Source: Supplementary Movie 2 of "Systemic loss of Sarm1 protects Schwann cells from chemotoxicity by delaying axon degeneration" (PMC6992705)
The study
The authors made zebrafish with loss-of-function mutations in Sarm1, a protein involved in axon degeneration. They cut sensory axons of the lateral line with a laser in living, anaesthetised larvae and film how axons, glia and immune cells respond.

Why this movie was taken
It is one of three matching recordings (wild type, Sarm1 mutant, Erbb2 mutant) of macrophages around a nerve wound. This one is the Sarm1 mutant, a 4-day-old larva carrying Tg[SILL:mCherry; Mfap4-memEGFP]. Red (mCherry) marks the lateral-line sensory axons; green (membrane EGFP under a macrophage promoter) marks macrophages. Single panel: proximal to the cut is on the left, distal on the right. The axons were severed by a laser pulse; the exact delay between cut and first frame is not stated. Frames are 5 min apart, for about 13 h. No clock or scale bar is visible in the two frames seen, and the scale is not given.

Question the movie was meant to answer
How do macrophages behave around severed axons in a larva lacking Sarm1, and what happens to the axons on each side of the cut?

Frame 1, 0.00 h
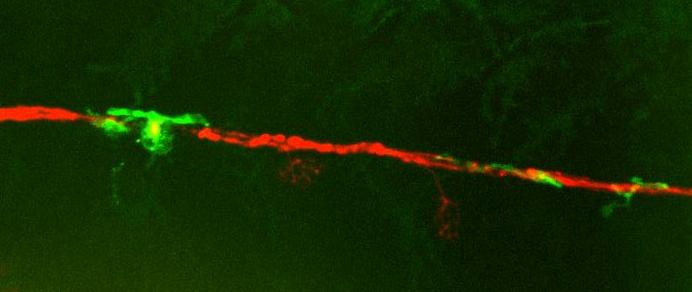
Lateral-line sensory neurons, with cell bodies in a ganglion near the ear, send bundled axons along the flank to hair-cell organs called neuromasts, and relay water-motion signals to the hindbrain. Unlabelled Schwann cells ensheath the bundle, and macrophages patrol it and clear debris. Cutting the bundle separates the distal axons from their cell bodies. In other work, injury activates Sarm1, an NAD+-consuming enzyme, and the resulting energy failure drives fragmentation, within hours in larval zebrafish. This larva lacks functional Sarm1, so the movie tests whether severed axons persist and whether macrophages still respond to a wound with little distal debris.

The nerve is already interrupted, and macrophages occupy the wound. At least one lies across the gap, its membrane stretched toward the distal stump and its rounded, ruffled body beside the nerve. Axonal mCherry overlaps that body, probably engulfed debris from the cut, although overlap in depth is possible. The proximal stump is compact. The distal axons are swollen and beaded near their cut end but remain continuous, and two fine terminal arbors, probably beneath neuromasts, still hang from them. Beading alone does not show that degeneration has begun. Farther distally, other macrophages lie along the nerve, perhaps residents on patrol; one frame cannot show whether they were recruited.

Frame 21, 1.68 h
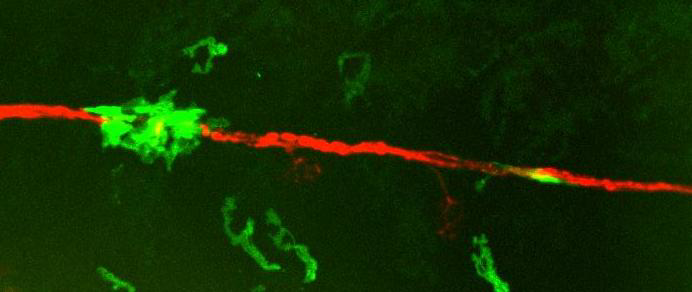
Macrophages are gathering at the wound, one of them along the severed nerve itself, while the distal axons stay intact. By 0.25 h the farthest distal macrophage has drawn up to the one stationed nearer the wound, and from about 0.34 to 0.75 h a macrophage streams from this pair along the distal bundle to the cut end. Which of the two it is cannot be told, but the axons it crosses remain continuous, so the nerve may serve as a track. In the gap, the few cells become a dense, ruffled cluster reaching from stump to stump, its area roughly doubling by 1.5 h, as branched macrophages close in from both sides of the nerve; some touch the cluster, which fits recruitment, while others stay outside it. Damage signals from the cut, such as ATP or hydrogen peroxide, are likely attractants; distal fragmentation is evidently not required.

Macrophages repeatedly probe the distal cut end, perhaps nibbling damaged membrane, but the axons behind it remain continuous and both terminal arbors persist, though fainter. This fits lost Sarm1 function, but is still early. One macrophage remains stationed on the distal nerve, now compact. The proximal stump has not visibly regrown.

The mCherry overlap in the gap stays put while macrophages reshape around it, so trapped debris or laser-scar autofluorescence is as plausible as engulfed cargo.

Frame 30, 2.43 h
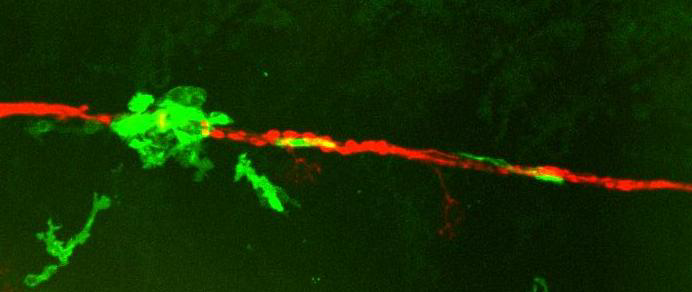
Macrophages are now surveying the severed axons beyond the wound, without visibly dismantling them. One macrophage, apparently the same cell throughout, climbs from below to the farther terminal arbor by about 1.93 h, touches it, then moves toward the wound and by 2.43 h lies stretched along the beaded axons. The arbor it visited survives, so contact alone does not trigger removal; intact axons may display too few "eat-me" signals such as phosphatidylserine. The macrophage stationed farther distally stays put, extending and retracting a thin process along the nerve.

At the wound, another macrophage descends from above and appears to join the cluster by 2.35 h. The cluster grows little overall, suggesting that recruitment is now balanced by departures or tighter packing.

The distal axons are more distinctly beaded near the cut but show no widespread fragmentation, still consistent with lost Sarm1 function. The proximal stump has a small side spur from about 2.01 h, possibly an early sprout, though the retreating macrophages also expose more of its tip.

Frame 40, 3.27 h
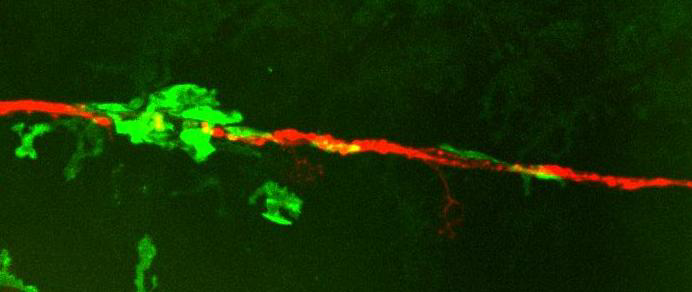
Macrophages are spreading from the wound cluster along the nerve. Their packed mass opens around a central hole by 2.85 h, and by 3.27 h it is drawn out along both stumps, with a thin process on the distal axons from about 3.02 h. This looks like redistribution rather than the response ending, because other macrophages still arrive below the proximal stump.

The survey of the distal nerve also repeats. The cell lying on the beaded axons is gone by 2.60 h, and another climbs from below, passes the farther arbor at about 3.02 h and probably is the one on the axons by 3.27 h. Both arbors survive, and the axons remain continuous. Near the cut, the bundle keeps alternating between swellings and narrow necks, with no sign of the beading reversing and no spread of breakage along the nerve, which fits the loss of Sarm1 function.

The mCherry overlap in the gap holds its place even as the cluster opens, favouring fixed debris or scar autofluorescence over mobile cargo. The proximal spur has not lengthened and is no longer distinct, weakening the sprout interpretation.

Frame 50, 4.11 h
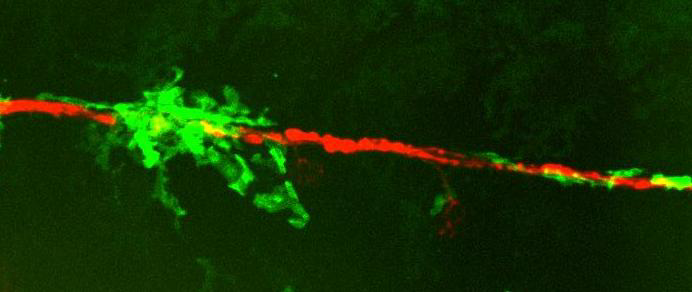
Macrophages again travel along the severed distal nerve, while the wound cluster reaches its greatest extent. From about 3.52 h cells enter from the far distal side, and by 4.11 h they form a chain with the stationed macrophage. The leading one advances toward the wound, as an earlier cell did soon after the cut, so the nerve sheath may serve as a track. Attraction by the axons is also possible, but no fragmentation precedes their arrival.

The wound cluster becomes more branched and covers more than three times its starting area at about 4 h. One macrophage approaches from above at 3.52 h and probably joins by 3.69 h, while cells below repeatedly reach toward and withdraw from the cluster, so traffic continues in both directions.

The distal cut end looks more segmented, with rounded beads partly separated beneath the macrophages. This could be limited tip breakdown or nibbling. Farther along, the axons remain continuous, supporting protection by Sarm1 loss. Another macrophage reaches the farther arbor by 4.11 h; its stalk looks dimmer, but the arbor persists. The proximal stump has not crossed the gap.

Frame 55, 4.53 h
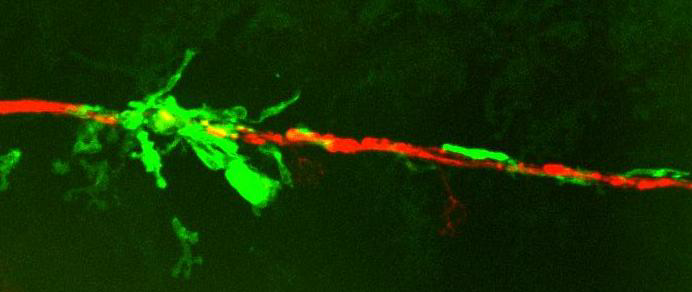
Macrophages are now trafficking along the nerve and, at the wound, beginning to disperse. The bright cell that entered from the far distal side migrates steadily toward the cut, slows beside the stationed macrophage, passes it, then speeds up and stretches smooth and thin along the bundle. This strengthens the idea of the nerve as a track. The axons it has crossed stay continuous, so it is probably migrating rather than feeding.

From about 4.19 h a large macrophage body emerges below the distal cut end and extends away from the nerve, and by 4.53 h it is rounded but still tethered by trailing strands. It carries no obvious mCherry. A fainter cell below detaches and moves off, and the cluster loosens. The mCherry spot in the gap, until now a fixed upright bar, shifts by about a nerve width between 4.11 and 4.45 h and sits in a rounding EGFP body, which favours material held by a macrophage over a fixed scar.

The distal tip stays segmented under macrophage membrane, which now also reaches the next swelling. The visiting macrophage leaves the farther arbor, whose stalk is distinct again, so its earlier dimming was not loss. Protection beyond the tip therefore holds, and the proximal stump has not crossed the gap.

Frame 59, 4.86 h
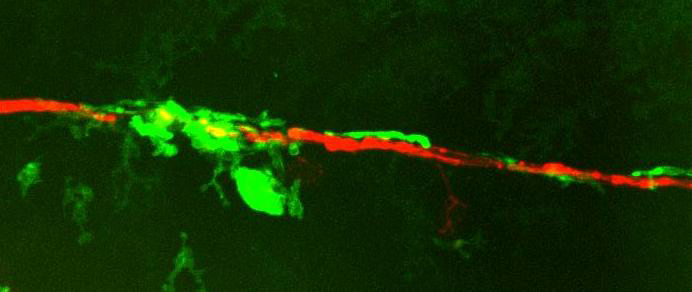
Macrophages are pulling together at the wound, so the cluster is not simply dispersing as I suggested. Its outward processes retract, a spindle-shaped cell above the distal stump draws in beside the nerve, and the mass flattens along both stumps. The large rounded macrophage does separate: its tether thins by 4.70 h, and although fine processes remain between it and the cluster, it barely migrates and shows no obvious mCherry.

The macrophage travelling along the nerve bunches up and ruffles partly off the bundle at 4.61 h, then stretches out again and advances toward the cut. This looks like a brief pause to probe and regrip, since the axons it leaves remain continuous. Macrophage membrane withdraws from the swelling behind the cut tip, leaving it intact, while a small EGFP-lined ring persists below it, perhaps a phagocytic cup or vesicle.

A dim macrophage moves distally to the farther arbor. Both arbors persist, but the nearer one has faded to roughly half its starting signal and the farther one to about two thirds, perhaps because severed axons receive no new mCherry, although bleaching or focus could contribute. The bundle just beyond the farther branch is thin and punctate, as it has been since the first frame, so this is not new breakdown.

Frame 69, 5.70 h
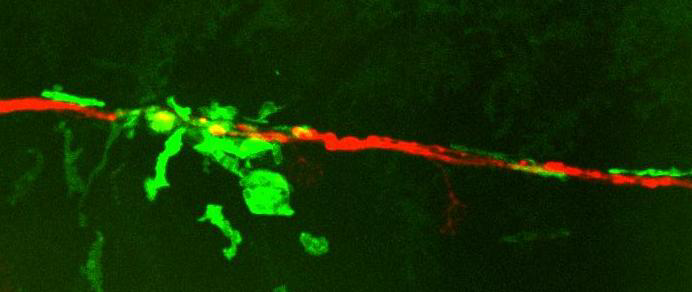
Macrophage traffic along the nerve again feeds the wound. The cell migrating along the distal bundle reaches the swelling behind the cut tip by 5.03 h, and after about 5.12 h it can no longer be told apart from the cluster. The axons it crossed remain continuous, supporting the nerve as a track. The end swelling, however, becomes narrower and keeps a patch of macrophage membrane, so nibbling or breakdown there is possible.

Traffic also runs outward. A bright macrophage below the gap reaches into the cluster, and an elongated cell, perhaps the same one, pulls away by 5.70 h. Another stretches along the proximal stump, from which no clear regrowth has yet emerged. The large rounded macrophage reconnects with the cluster, so its separation was not final. From 5.28 h it shows dark vacuole-like spaces without obvious mCherry, possibly macropinosomes or phagosomes holding unlabelled material.

The mCherry spot now lies within a distinct rounded EGFP body, and its labelled area is about 1.6 times what it was near 2.4 h, so a macrophage that is still taking up axon debris is the likelier explanation, although a focus change could add to it. Both arbors persist, and the thin distal stretch has not broken.

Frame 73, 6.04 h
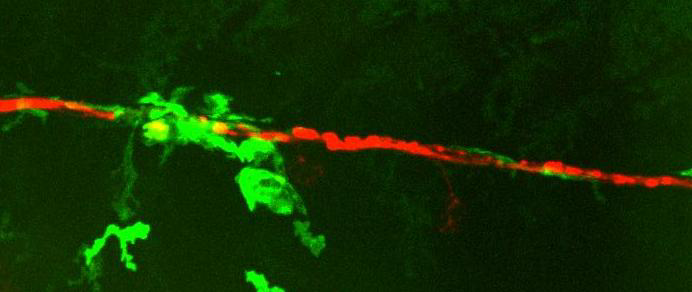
Macrophages are leaving the wound even as the remaining cells consolidate into a dense core, so traffic currently favours departure. The bright elongated cell detaches and moves quickly away from the nerve until about 5.87 h, then slows and branches beside a dimmer macrophage, perhaps returning to local surveillance. A second bright cell below the wound leaves the field. Farther distally, a macrophage on the nerve withdraws away from the cut, showing that the track carries traffic both ways. The cell on the proximal stump stretches to the cluster at 5.79 h, but its fate is unclear.

The rounded mCherry-positive body starts to slide out of the gap, shifting across the nerve line by about one nerve width by 6.04 h. A fixed scar would not do this, so engulfed axon debris is now the better reading. The large macrophage's dark spaces enlarge and its cytoplasm thins around them, supporting vacuolation, though their contents remain unknown. A dim cell beside it is linked by a fine strand at 6.04 h.

Macrophage membrane withdraws from the swelling behind the cut tip, leaving it full and rounded, which weakens my suggestion of nibbling there. The beaded distal axons and both arbors persist, consistent with Sarm1 loss. A very faint mCherry line leaves the proximal tip, too weak yet to call regrowth.

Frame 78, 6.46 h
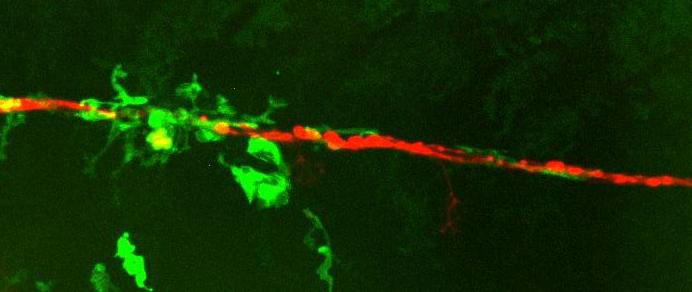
Macrophages continue to leave the wound, and those that stay switch from a dense core to a branched, searching form. A faint cell detaches below the gap by 6.12 h and moves away from the nerve. The bright branched cell beyond it folds up around 6.29 h and also moves off, so its earlier pause was not settlement. Another macrophage travels proximally along the proximal stump from 6.29 h, showing that this side also carries outward traffic. The dim cell linked to the large vacuolated macrophage stretches away and detaches. The large cell itself separates from the core again by 6.46 h.

The mCherry-laden body keeps moving away and now lies between one and two nerve widths off the axis, supporting a phagocyte carrying axon debris. In the space it vacated, a thin, faint mCherry strand arches from the proximal tip to the foremost distal bead by about 6.4 h. These are probably the first regrowing axons; in wild-type larvae, slow pioneer neurites leave the proximal stump within a few hours of cutting [PMC3780720].

The remaining macrophages extend thin processes, some over the proximal tip, probably probing as attractants weaken. Membrane returns to the swelling behind the distal cut and reaches onto the beaded axons, but both survive, so contact remains reversible. The arbors persist.

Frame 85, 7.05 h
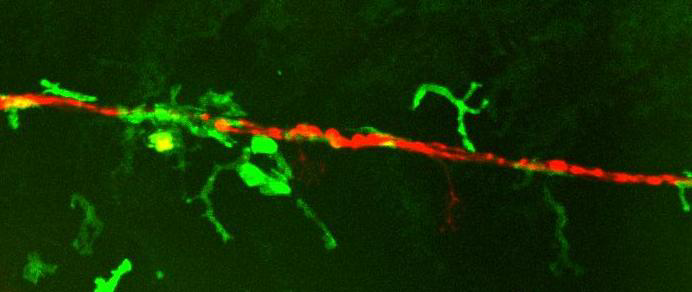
Macrophages keep draining from the wound while fresh ones survey the severed axons farther out, so the response is turning over rather than simply ending. Two faint cells peel away beneath the proximal tip at 6.54 to 6.63 h and move off the nerve. A brighter one slides proximally along the stump, baring a tapered tip; a process below that stump extends until about 6.71 h, then retracts.

From that tip the fine mCherry strand across the gap becomes easier to see, brighter near the proximal stump and thinning toward the distal bead, as expected if pioneer axons are growing out from the proximal side.

A branched macrophage enters from above at 6.63 h and reaches the distal nerve beside the farther arbor by 7.05 h, perhaps attracted there or finding it by random search. Farther along, a dim cell hangs a long process off the bundle. The axons and both arbors persist through this exchange, still fitting Sarm1 loss.

The large macrophage's vacuoles are less evident as it compacts, and long processes spread beside it, possibly its own or those of neighbours. The mCherry-laden body drifts farther from the nerve, to about two and a half nerve widths by 7.05 h, while the surrounding membrane withdraws. Its movement independent of the nerve rules out a fixed laser scar.

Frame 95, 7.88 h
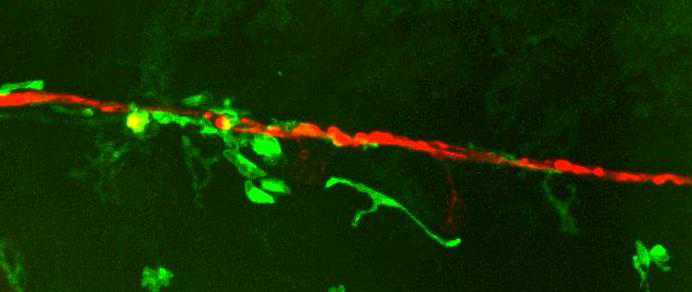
Macrophages keep clearing out of the wound, and one appears to be carrying axonal material away. The mCherry-positive rounded body, already off the nerve, turns proximally and climbs back toward the proximal stump while the distal cut end stays put, which favours engulfed axon debris inside a motile macrophage. The long processes below the gap detach and migrate away by 7.21 h, so they were neighbouring cells, as is another that leaves beneath the proximal tip. The large macrophage resolves into several lobes or cells, one flattening along the distal stump before rounding again.

Surveillance continues distally: the branched macrophage crosses to the other side of the nerve by 7.21 h, lingers around the farther arbor, then stretches toward the wound. A bright cell farther out also leaves the bundle. Both arbors and the beaded axons survive, still fitting Sarm1 loss.

The mCherry strand between the stumps is now continuous and brightening. Because mCherry is recorded separately from the macrophage EGFP, departing macrophages should not simply unveil it, so regrowing proximal axons are the likelier source. Whether they grow along the distal segment or join it is not shown.

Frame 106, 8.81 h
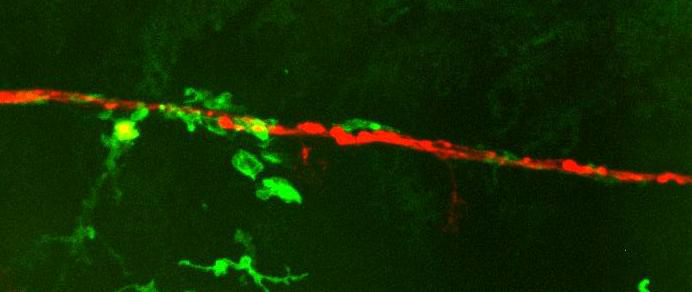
Macrophages still survey the wound, but one scout meets other macrophages and leaves rather than settling. The branched cell from the farther arbor pulls in its tail, advances below the gap and touches the rounded cells at 8.39 to 8.47 h, then withdraws and ramifies farther from the nerve by 8.81 h. Those rounded cells stay put; one hollows into an EGFP ring, probably around a large vacuole, while the cell under the distal stump flattens against the axons.

The mCherry-laden body slows near the proximal stump and puts out processes, apparently meeting a dimmer cell below, which supports cargo inside a living phagocyte. Macrophage membrane overlaps the foremost distal bead at 8.05 h and then uncovers it intact, while other membrane spreads distally along the bundle.

The main axons and farther arbor persist, fitting Sarm1 loss. The strand between the stumps is now nearly twice as bright as at 7 h, consistent with more axons following the pioneers. In the nearer arbor, a short bright stalk appears from 8.22 h while the older fine branches remain faintly visible around it. It could be a regrowing axon that has reached this branch, or a local swelling of an old one; the timing after the bridge formed favours the first, but no tip can be followed through the bright distal bundle.

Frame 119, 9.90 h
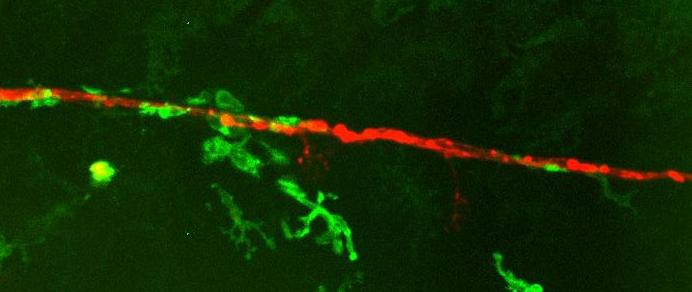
Macrophages leave the wound one by one, while the severed axons they pass survive. The mCherry-laden body draws steadily away from the proximal stump and ends rounded and isolated, strengthening the case that a phagocyte is carrying axon debris away. A neighbouring macrophage rides proximally along the stump, keeping that side in use as an exit route.

Beneath the distal cut end, the hollow cell draws up among its neighbours by 9.14 h, and a dim branched cell then detaches from this group. The brighter rounded macrophage meets the returning scout through a fine strand at 9.39 h, then stretches out until the two are hard to separate at 9.90 h, probably contact rather than fusion. Another cell crosses beneath the swollen axons, dangles a long process, then disappears from them without leaving a break.

The nearer arbor starts to brighten again from about 9.5 h, its stalk joining the bundle and carrying fine, punctate branches, which fits regrowing axons reaching it. The farther arbor keeps fading slowly, so an overall gain in signal does not explain the change. The strand between the stumps now runs unbroken and holds a steady brightness, making regrowth across the gap likely.

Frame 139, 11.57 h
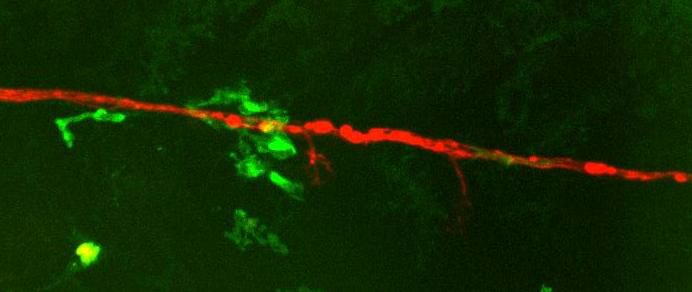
Regrowing proximal axons now bridge the gap in number and appear to enter the arbors in order, nearer first. The strand between the stumps nearly doubles in brightness, thickens into parallel mCherry fibres, clear by 10.99 h, and by 11.57 h runs without an obvious break into the beaded distal segment. The nearer arbor brightens steeply from about 10.8 h, to some 2.5 times its 9.7 h signal. The farther arbor is then at its dimmest, but a bright fibre enters its stalk at about 11.2 to 11.4 h and reaches roughly the branch point by 11.57 h, a visible advancing front. In other Sarm1-mutant larvae, regrown lateral-line axons passed the surviving distal segments without fusing and reinnervated neuromasts [PMC7382949], so growth alongside is the likelier reading here.

One macrophage, probably from the group that had met the scout, wraps the nearer arbor at about 10.1 h, stays on it near 10.5 h, then moves off and spreads its branches below. Even this close embrace removes neither old nor newly bright branches.

The mCherry-laden phagocyte moves farther from the nerve, pauses from about 10.48 to 10.99 h, then drifts on. The proximal stump is largely cleared of macrophages by 10.99 h, and one elongated cell lies beneath it at 11.57 h, probably departing from the wound edge; a compact group remains at the wound.

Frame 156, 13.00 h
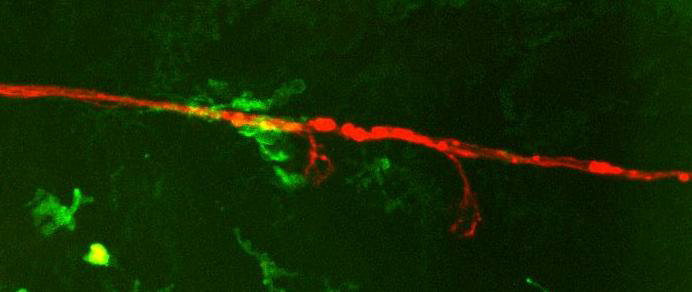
Regrowing axons probably complete their reinnervation of the farther arbor, while the macrophages that left the wound patrol nearby tissue. The bright front in the farther stalk passes the branch point and spreads through the arbor between about 11.6 and 12.5 h, leaving it five to six times brighter than at 11 h. The nearer arbor brightens less steeply, having risen first. This near-to-far order, and the moving front, are hard to explain by focus; the bundle beyond the farther arbor gains no such signal.

The elongated cell beneath the proximal stump moves proximally, straddles the nerve by 12.08 h, then reverses out. It stretches away from the nerve by 12.75 h and spreads a broad lamella near the mCherry-laden phagocyte at 13.00 h. A dim macrophage also comes close to that phagocyte, which has almost stopped moving and keeps its mCherry, suggesting slow digestion. Another dim macrophage lies on the beaded distal axons from about 12.08 to 12.50 h, then moves off between the arbors, leaving the bundle unbroken.

Beyond the farther arbor, where little new growth is evident, the old distal axons are still continuous after 13 h. They are thinner between their beads and somewhat dimmer than in the first hours, so they are changing slowly rather than fragmenting, as expected without Sarm1. Macrophage recruitment and debris uptake clearly did not require widespread distal fragmentation.

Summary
Lateral-line sensory axons carry hair-cell signals to the brain, while macrophages patrol the nerve and clear debris. In other work, Sarm1 drives fragmentation of severed axons; here, without functional Sarm1, the distal axons stayed beaded but continuous for 13 h. Macrophages already occupied the gap at 0 h, formed a dense cluster by 1.68 h, and covered most area at about 4 h. They also ran along the distal nerve to the wound, first at 0.34–0.75 h and again from 3.5 to 5.1 h. Net clearance followed from about 6 h. Macrophages repeatedly touched axons and terminal arbors, then left them unbroken. A rounded, mCherry-positive body, probably a phagocyte holding axon debris, slid off the nerve axis from about 5.7 h, moved proximally from 7.2 h, and was well away by 13 h. A faint strand spanned the gap by about 6.4 h, brightened from 7 h and became parallel fibres by about 11 h, probably regrowing proximal axons. Both arbors, which had faded, then brightened in order, the nearer clearly from about 9.5 h and the farther from about 11.4 h. A small macrophage group remained at the wound.

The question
The movie answers this largely. Macrophages gather (0–4 h), survey the distal nerve throughout, then mostly disperse (6–13 h). Recruitment and probable debris uptake therefore do not require widespread distal fragmentation. Distal survival is clear in the bundle beyond the farther arbor, which gains no new signal, though it becomes thinner between beads and somewhat dimmer; the cut tip looks segmented at 4.11 h. The proximal stump regrows: a strand is visible from about 6.4 h, and an advancing front is resolved in the farther arbor's stalk (11.2–12.5 h). In the matching wild-type recording, dark gaps open from about 2 h and occupy about a quarter of the distal tract by 4.5 h, against almost none here, although that tract later fills in again from an unclear source. Published wild-type lateral-line axons begin fragmenting about 3 h after cutting [PMC3780720]. The macrophage cluster also peaks later in the wild-type movie (about 9–10 h against 4 h). With one larva each and unknown delays after cutting, survival fits Sarm1 loss, but a macrophage difference is only suggested.

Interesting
First, the bridge brightens first, then the nearer arbor, then the farther one behind a visible front. This points to regrown axons reinnervating neuromasts while old distal axons still stand. Confidence is fairly high for regrowth. Whether they fuse is not shown here, but photoconversion in other Sarm1 mutants found no fusion in seven cases, with new axons growing past the old ones [PMC7382949]. Open is whether surviving old terminals compete with new ones for hair cells; two-colour labelling with synaptic markers and calcium imaging would test this.

Second, macrophages contact severed axons, even embracing the nearer arbor at about 10.1–10.5 h, without removing them. Contact is fairly certain at this resolution; the reason is not. Intact axons may expose too little phosphatidylserine. An annexin V or lactadherin reporter could be compared with wild type, and phosphatidylserine exposure forced in axons.

Third, a large macrophage at the wound develops dark vacuole-like spaces (5.28–6.04 h) without obvious mCherry. It may take up fluid or unlabelled debris, such as Schwann cell material. Vacuolation is likely; its contents are unknown. Labelled Schwann membranes, fluorescent dextran and lysosomal dyes could distinguish these.

